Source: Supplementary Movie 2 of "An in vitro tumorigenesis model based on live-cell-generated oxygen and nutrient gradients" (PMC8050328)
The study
The authors culture mouse mammary tumor cells (4T1) and macrophages on glass under a chamber top with one small central opening (about 0.7 mm), the only route for oxygen and nutrients to diffuse in. They use this restricted exchange environment chamber as a 2D model of the tumor microenvironment and study how cells behave at different distances from the opening.

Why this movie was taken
It follows a disk of 4T1 cells, already formed around the opening during chamber culture, after the chamber top is taken off and the cells are back in normal oxygen. Cells express GFP (green), which marks the cells themselves and is not an oxygen sensor. Widefield fluorescence, 4x objective, an image every 2 h; the printed clock runs from 0 to 48 h. Only one quadrant of the disk is shown, with the disk centre at the upper left corner. Yellow arrows were added by the authors to point out individual cells. Scale bar 100 µm.

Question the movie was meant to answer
What happens to the disk, and to individual cells in it, once the chamber top is removed?

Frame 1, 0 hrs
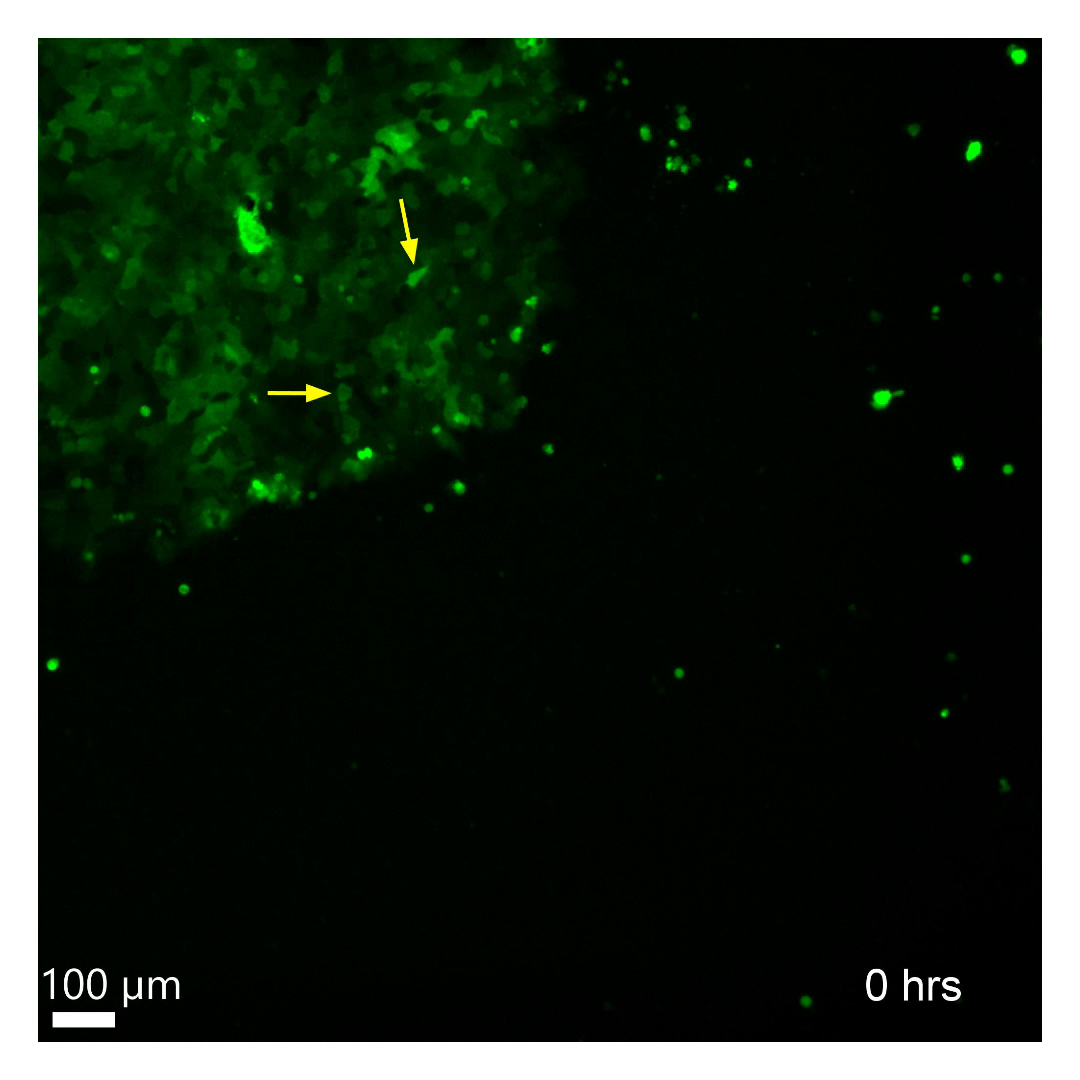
This tumor cell colony was shaped by its own metabolism. Under the chamber top, oxygen and nutrients entered only through the central opening, and 4T1 cells consumed them as they diffused outward, so supply probably fell with distance. Two responses to that fall made the disk. In the authors' companion movie of a covered culture, cells that began all over the glass thinned outside to scattered round bodies, while the outline of the remaining colony drew inward to about 0.7 mm from the centre; the authors describe migration up the gradient. The rim therefore marks both where cells failed and where survivors gathered. Here the sheet reaches about 0.83 to 0.95 mm, well beyond the opening's 0.35 mm radius, and ends abruptly. Outside lie small, round cells or remnants, probably dying or loosely attached; GFP alone cannot establish viability.

Within the nearly confluent sheet, cells are packed, many polygonal and some elongated. GFP brightness varies, probably through expression, rounding or local piling, so it should not be read as oxygen level. One arrow marks a spindle-shaped cell inside the margin, the other a dimmer, compact cell.

With the top removed, the surrounding glass is no longer starved. Is the rim a reversible boundary? This single frame shows no movement yet.

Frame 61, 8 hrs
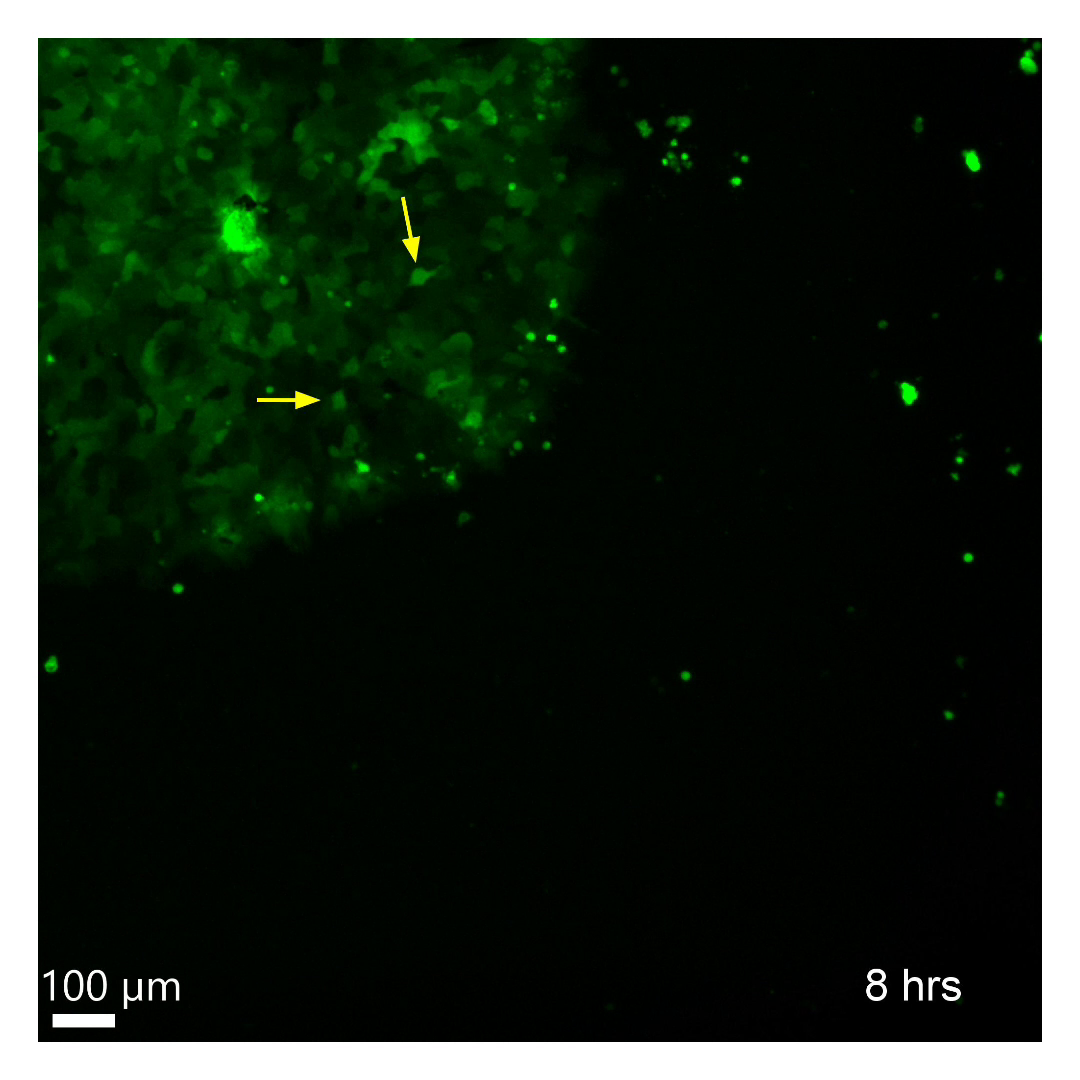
The disk has begun to reclaim the bare glass, but only after a lag: the rim gains less than 10 µm by 4 h, then about 40 µm by 8 h, already near 10 µm/h. The 2 h picture is identical to the 0 h one, so the first hours are not truly sampled and the lag's length is uncertain. The sheet stays continuous as it advances, with fine spikes along its side margin and no obvious stream of single cells leaving it, which suggests rim cells crawl and spread while still attached to neighbours. Some bright, piled cells at the rim become more diffuse, consistent with flattening onto the glass. Division may contribute, but no clear mitosis can be followed at this sampling.

Only the outer band moves yet. Between 4 and 8 h, cells beyond about 0.7 mm from the centre flow outward at roughly 5 µm/h, while those farther in show none. The arrowed cells fit this: the spindle-shaped one repositions thin processes, and the compact one becomes more angular and shifts only slightly. They are motile, but probably crowding still limits their travel.

Outside, most bodies remain round and found no colonies. One breaks into smaller pieces, consistent with cell death, so recolonization so far comes from the disk.

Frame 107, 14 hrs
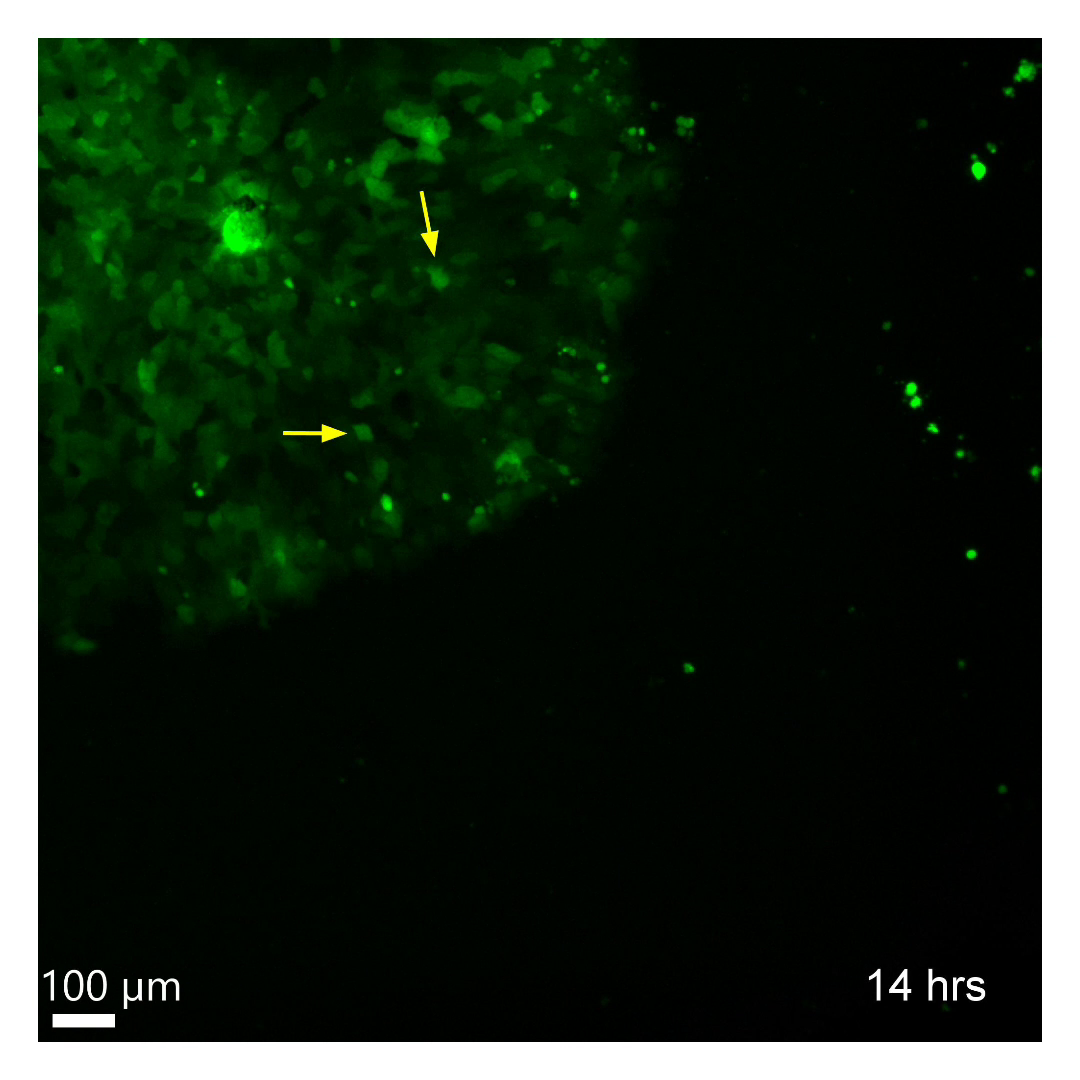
The disk's expansion has sped up to its working pace: the rim gains roughly 80 to 120 µm along most of its length in 6 h, about 15 µm/h, up from about 10 µm/h over 4 to 8 h. The rise is gradual and peaks near 17 µm/h by 10 to 12 h. Cells may have needed time to recover from low oxygen and nutrients before rebuilding adhesions and protrusions, though this movie does not measure that. In scratched, unstarved sheets of another mammary tumor line, coordinated motion also spreads backward from a new edge [PMC4109844], so some delay may need no starvation.

The advance now involves cells well behind the margin. The arrowed cell nearer the lower rim travels about 65 µm almost straight outward, and the other about 30 µm while retracting its process and becoming compact, so crowding no longer holds them. A bright clump deeper in the disk stays put, so motion is greatest toward the free edge, as in a spreading sheet under traction. Covered area grows by about a fifth; spreading or division could supply it, and no mitosis is resolvable.

The sheet meets bodies lying near its edge. One round body may have flattened into it, so cells outside the disk might contribute slightly.

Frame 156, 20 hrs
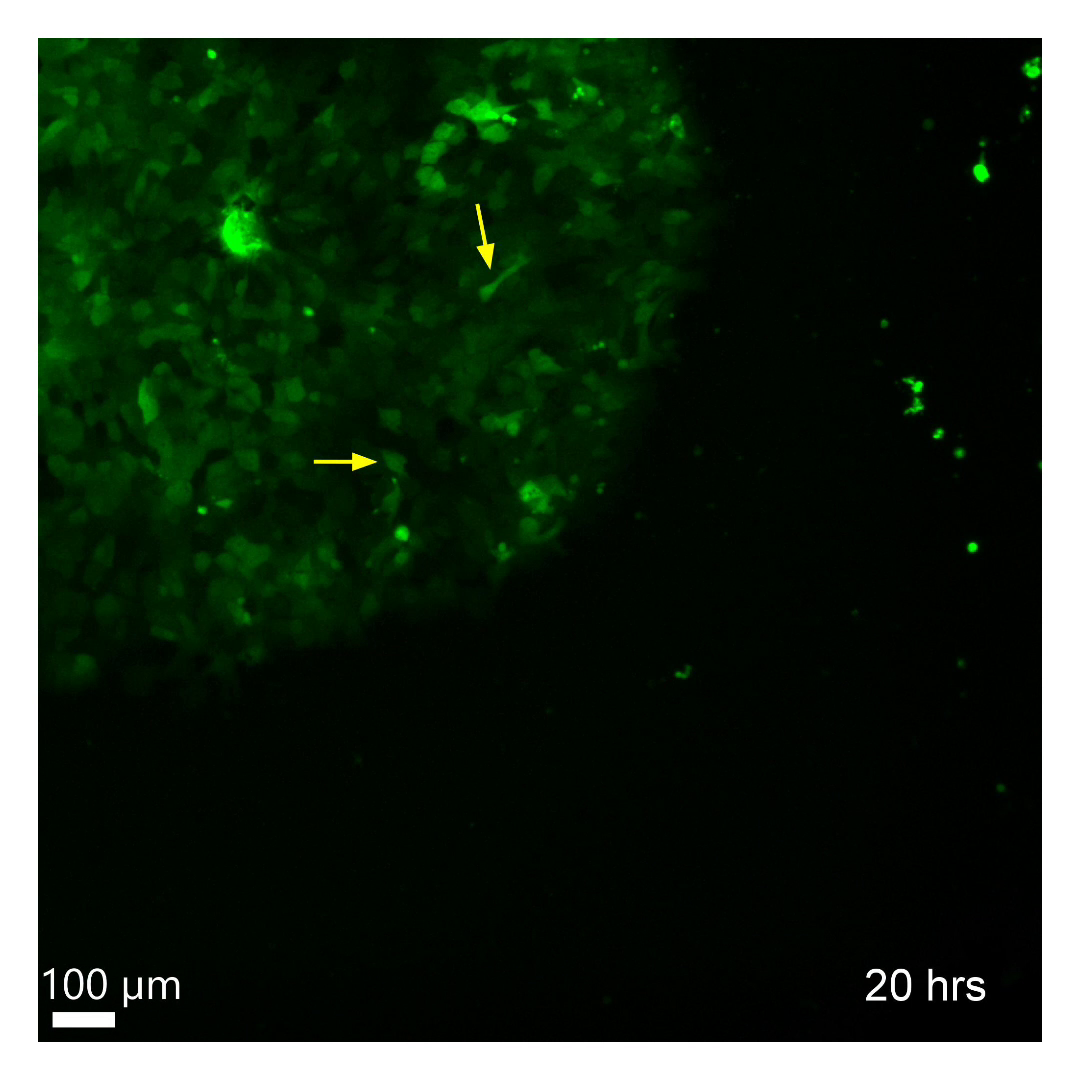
The sheet is now in sustained outward migration. Its rim gains about 50 to 90 µm in 6 h, so the advance continues without accelerating further, at a similar or slightly lower speed than in the previous interval. The margin stays cohesive, and some rim cells lie stretched along it rather than pointing outward, suggesting neighbours still constrain one another.

Cells behind the rim keep pace. The upper arrowed cell travels roughly 80 to 100 µm outward; compact at 14 h, it is elongating by 18 h and becomes a long spindle by 20 h. Its long axis lies oblique to its route, so it is probably squeezing between moving neighbours as well as crawling. The lower arrowed cell stays compact and shifts about 65 µm outward. A bright cluster near the upper margin also moves outward and loosens into distinct cells, while the deeper clump still stays put, again placing most motion peripherally.

The rim has reached some nearby bright bodies. A few isolated ones farther out become irregular, which could mean fragmentation or attempted spreading.

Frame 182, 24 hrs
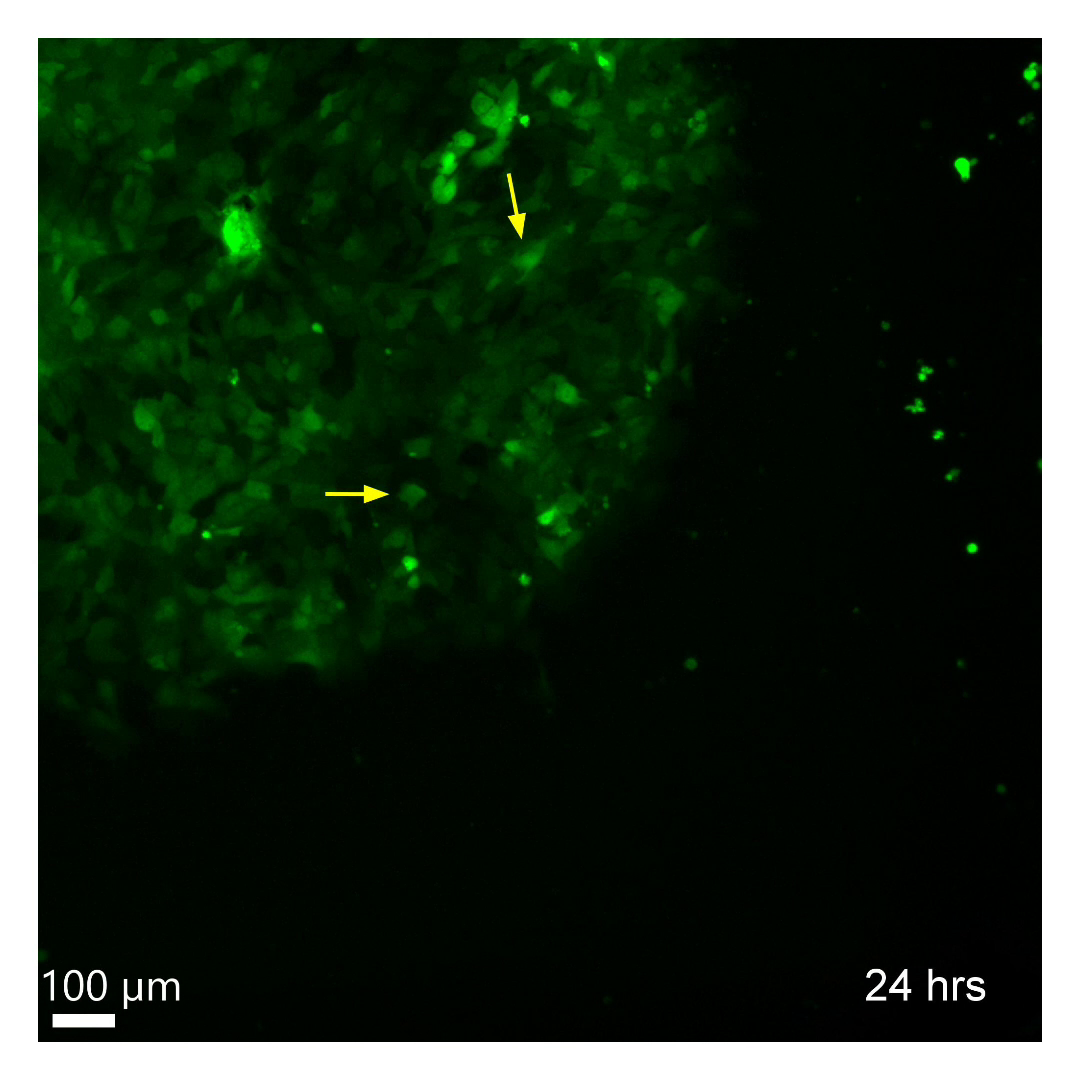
The sheet keeps advancing as a cohesive front. Its rim gains roughly 40 to 90 µm in 4 h, about 10 to 20 µm/h, so the faster migration that followed the slow start is holding. The lower arrowed cell travels about 55 µm almost straight outward, roughly matching the rim, as expected if followers crawl while linked to neighbours. The upper arrowed cell moves about 50 µm, much of it sideways around the disk and along its former spindle axis, then becomes shorter and broader. Individual cells therefore probably steer and change neighbours within the outward flow. The deeper clump stays put.

The lower rim sends out its first clear candidate for a leader. At 22 h a cell reaches several tens of µm onto bare glass with a broad, fan-like end, probably a lamellipodium, joined to the sheet by a narrow stalk. By 24 h the fan is gone and a faint spindle or process projects farther along the rim; whether it is the same cell, and still attached, is uncertain. Outside, one irregular body has rounded up, so any spreading there was not sustained, and no outside body founds a colony. Division may help fill the enlarged sheet, but none can be resolved.

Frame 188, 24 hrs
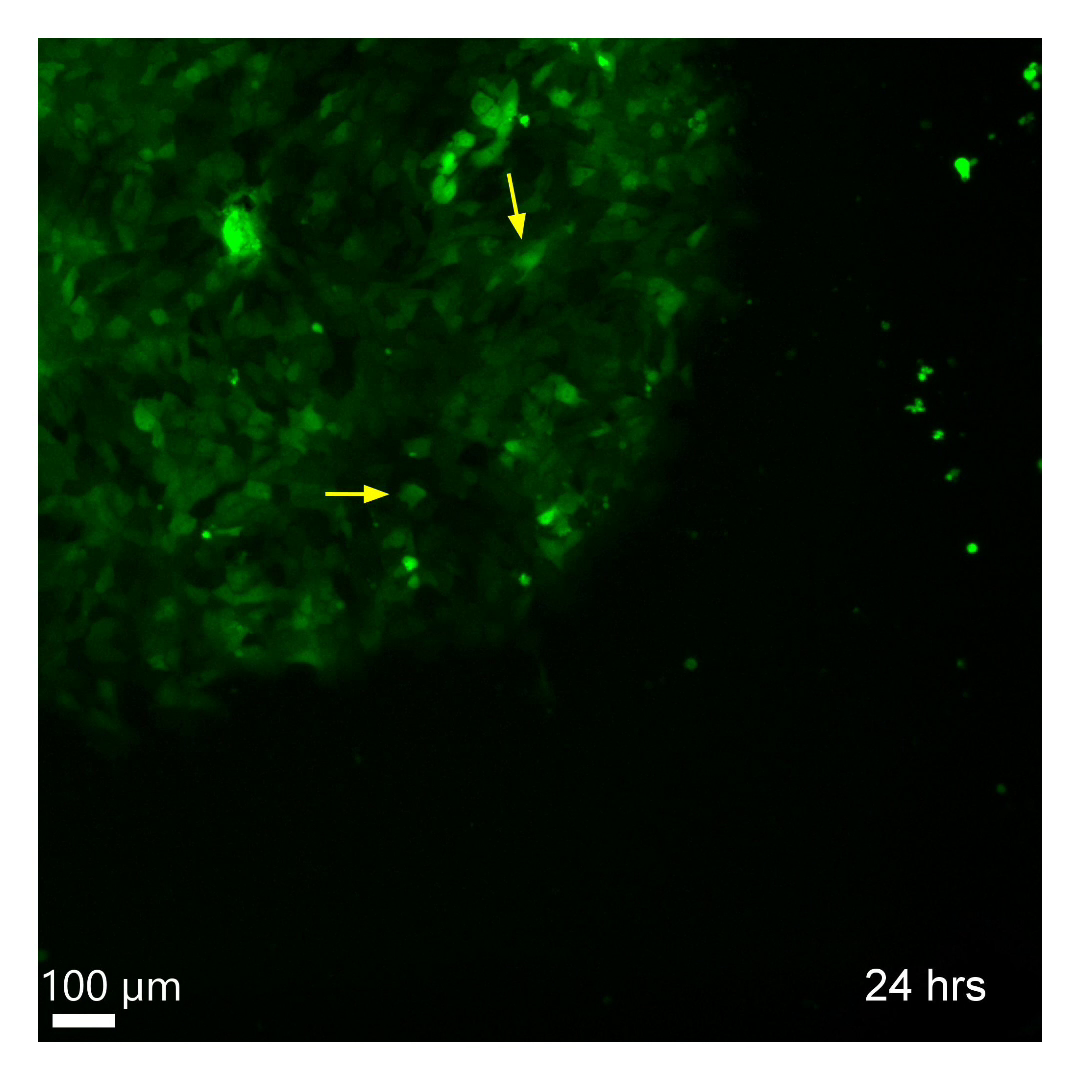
The cells have had no time to change here: the clock still reads 24 hrs, and this is the same 2 h time point shown again. The rim, both arrowed cells, the deeper clump and the bodies outside are all exactly where they were, so the stillness says nothing about whether the sheet has slowed or paused, and the estimate of about 10 to 20 µm/h for the preceding interval stands.

The faint elongated cell or process beyond the lower rim is also unchanged, so its role as a leader remains untested. If it is one, later time points should show the sheet following it outward while it stays connected; if it is a detached cell, it should move independently or round up.

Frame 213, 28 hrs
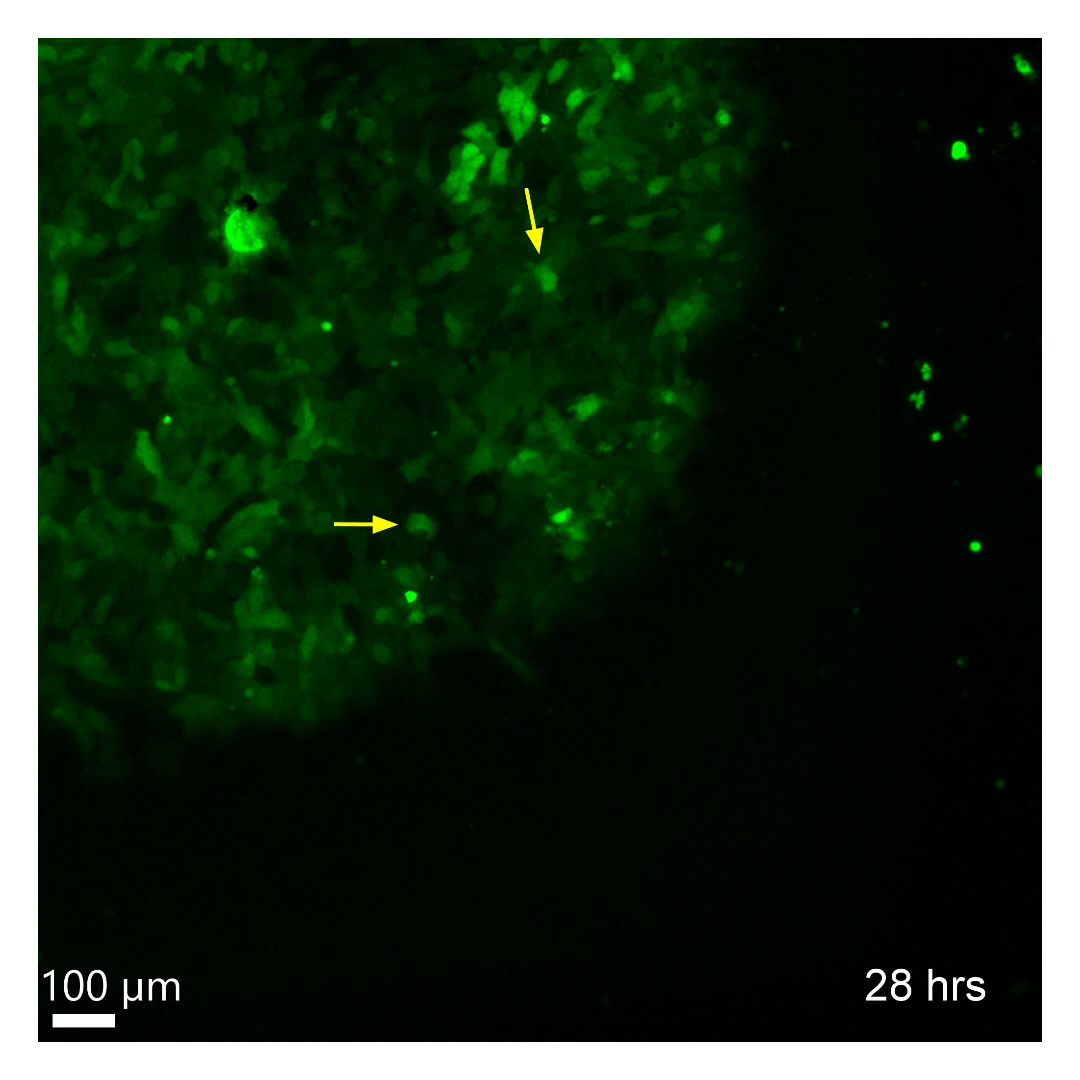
The sheet is still migrating outward as a cohesive body, with no sign of stalling after more than a day in normal oxygen. The rim gains roughly 40 to 80 µm in 4 h, about 10 to 20 µm/h, though unevenly. The upper arrowed cell travels about 45 to 50 µm, now mostly outward, and becomes compact with short processes; the lower one moves about 50 µm outward. Both broadly keep pace with the rim, so cells well behind it are probably crawling while coupled to neighbours. The deeper clump again stays put.

The leader idea gains little support: the faint process at the lower rim is lost from view by 26 h, and the local front hardly advances. At 28 h a distinct spindle cell projects close by, still touching the sheet, but its identity with the earlier one is uncertain. Such protrusions may be brief probing.

Outside, one round body dims and disappears, consistent with lysis or detachment.

